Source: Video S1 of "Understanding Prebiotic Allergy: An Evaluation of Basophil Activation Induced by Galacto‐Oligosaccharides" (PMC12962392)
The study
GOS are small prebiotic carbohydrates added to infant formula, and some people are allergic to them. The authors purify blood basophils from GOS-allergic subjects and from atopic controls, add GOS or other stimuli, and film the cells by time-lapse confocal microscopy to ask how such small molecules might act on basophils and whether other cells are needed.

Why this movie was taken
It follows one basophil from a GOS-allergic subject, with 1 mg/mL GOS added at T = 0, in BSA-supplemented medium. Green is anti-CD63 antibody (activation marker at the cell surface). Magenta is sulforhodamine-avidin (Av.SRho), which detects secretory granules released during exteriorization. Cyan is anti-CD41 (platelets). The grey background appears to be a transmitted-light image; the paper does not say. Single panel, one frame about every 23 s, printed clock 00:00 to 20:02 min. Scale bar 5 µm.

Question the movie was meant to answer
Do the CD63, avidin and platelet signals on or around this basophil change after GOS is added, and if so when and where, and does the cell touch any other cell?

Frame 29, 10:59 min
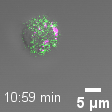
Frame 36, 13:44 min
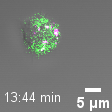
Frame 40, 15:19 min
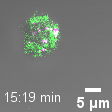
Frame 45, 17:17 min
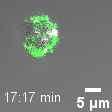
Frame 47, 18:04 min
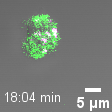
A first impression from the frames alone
Matrix exposed by about 3-4 min gains strong CD63 overlap only about ten minutes later, at the same fixed site. Frames: the main marginal patch is avidin-positive from about 03:08-04:42 and stays nearly CD63-free through 11:47, although CD63 is already abundant around it. From 12:34 it becomes increasingly double-positive and is almost fully so by 18:51-20:02, without moving. Known: granule fusion should expose CD63 and matrix together. Inference: dense matrix may keep antibody out of the open granule until it loosens, CD63 may leave the fusion site and later return or be trapped, or new granules may fuse into the old opening. If so, CD63 staining lags and partly misplaces exocytosis, so CD63 read at early times would under-report open granules.

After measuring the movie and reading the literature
CD63 lags granule marker across the whole cell
In the one allergy cell filmed, the surface marker CD63 shows up a minute or two after released granule material and then builds up slowly, and the main granule patch was never clearly short of CD63 compared with the membrane around it.

The claim needs unclipped z-stacks and more cells; neither exists here. Everything below is one cell with four avidin sites.

When a basophil degranulates, granules fuse with the surface, exposing a matrix that avidin binds and placing CD63 in the membrane. The first reader saw a matrix patch almost free of CD63 for about ten minutes that then filled, and suggested that dense matrix keeps antibody out.

The merged movie is colour added to grey, so green can be read beneath magenta until it clips. This removes the central claim. Between 3 and 14 min, patch CD63 is 0.74-1.12 times its rim. The dip at 7-10.5 min is matched by 32-47% of dummy blocks against the rim, edge blocks included. In frame 29, 55% of patch pixels already carry visible CD63. The patch looks magenta because avidin is near the display ceiling.

What is seen is a cell-wide lag: equal areas of CD63 appear 1.2-2.0 min after avidin. Half-times, 5.5 against 13.7 min, exaggerate it because avidin clips. Figure 1D shows this order for the same cell and Fig. 1B, by eye, for one more; the text does not comment. Slow CD63 in basophils, peaking at 20-40 min, is quoted in PMC11179429.

Some measurements favour the first reader. Before 12.3 min the patch is only 0.75-0.92 of the right margin as a whole and reaches half its final level later, 13.4 against 8.6 min. Its onset lag is 1.6-4.7 min, longer than the cell's. Against brightness-matched dummies, 9% are as low early and 5% step as much. These leave room for a small local delay.

One part survives as a level: by 17-20 min the patch exceeds its rim by about 1.4 times and membrane 2-3.3 um away by 1.9, reached by 4% and 1% of dummies. As a change it is less convincing: 11-19% of dummies match the fold in most comparisons, 3% in one. The 12-15.5 min rise takes in the surrounding micrometre. Only 1 of 4 sites keeps a gain over its rim; two were CD63-rich from the start.

Cause is untested. Continued fusion at this margin or folding of a crescent-shaped cell could give the late level. Antibody exclusion is not supported, nor strictly excluded. The caution that avidin shows release before CD63 holds for this cell, and the source figure already shows it. The finding is mostly a display effect on ordinary kinetics.

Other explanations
1. Continued or compound fusion at the main margin, making a late local hotspot. For: late level reached by 1-6% of dummies; avidin in the window also grows (about 3,900 to 5,600 units, 9-20 min); rise extends about 1 um around the patch. Against: 1 of 4 sites; as a fold change 11-19% of dummies do as well. About 40% as cause of the late level; untested.
2. Geometry or focus as the cell becomes crescent-shaped. For: shape change, edge position. Against: edge-only dummies reach the late level in only 6% (rim) and 0 of 47 (far) cases. About 30%.
3. Dense matrix excludes antibody until it loosens. For: 0.74-0.79 dip at 7-10.5 min with the narrow rim, patch below the right margin as a whole, lower inner site 0.88 at 7-10.5. Against: dip within dummy spread; upper and bottom sites are CD63-rich from the start (1.39, 1.67). About 12%.
4. CD63 leaves and returns or is trapped. No early peak followed by loss in the main patch. About 5%.
5. Dye leakage. 278 of 354 green-saturated pixels in frame 52 have little red; 14 of 24 avidin-saturated pixels in frame 29 have little green. Growing leakage above the avidin ceiling cannot be fully excluded. Under 5%.
6. Chance regional fluctuation, about 10%.

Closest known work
Nearest: PMC11179429 (opened), human lung mast cells after anti-IgE: CD63 and avidin both peak at 10 min; staining on ice is complete in 8 min; its discussion cites a basophil study with CD63 and CD107a peaking at 20-40 min and CD203c, CD164, CD13 at 5-15 min. Same: slow CD63 in basophils. Differs: fixed-time flow cytometry, no single-site overlap; in mast cells CD63 does not lag avidin. Left as new: only a late CD63 level at 1 avidin site in 1 cell.
PMC1190199 (opened): CD63 exposed by granule fusion; no site timing.
PMC12255121 (opened, passages): CD63 with OCT3 in one membrane region of basophils; no avidin staining in the passages.
PMC7730031 (opened, passages): same anti-CD63 clone; no avidin.
PMC6075471 (opened): no avidin.
Joulia 2017 (cited in the source Methods) was not found and not read.

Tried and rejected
Reading the merge colour by eye (magenta hides moderate green). Half-times as the size of the lag (biased by avidin clipping; replaced by equal pixel counts). Antibody exclusion (no early deficit beyond dummies). Dye leakage as main cause. A sharp patch-only switch at 12-14 min (regional). My first statement that the fold change was rare (3%) is narrowed: other baselines give 11-19%. Avidin-CD63 pixel correlation falls from 0.63 to 0.27 as CD63 spreads. Ten searches found no paper timing CD63 against avidin at single sites.

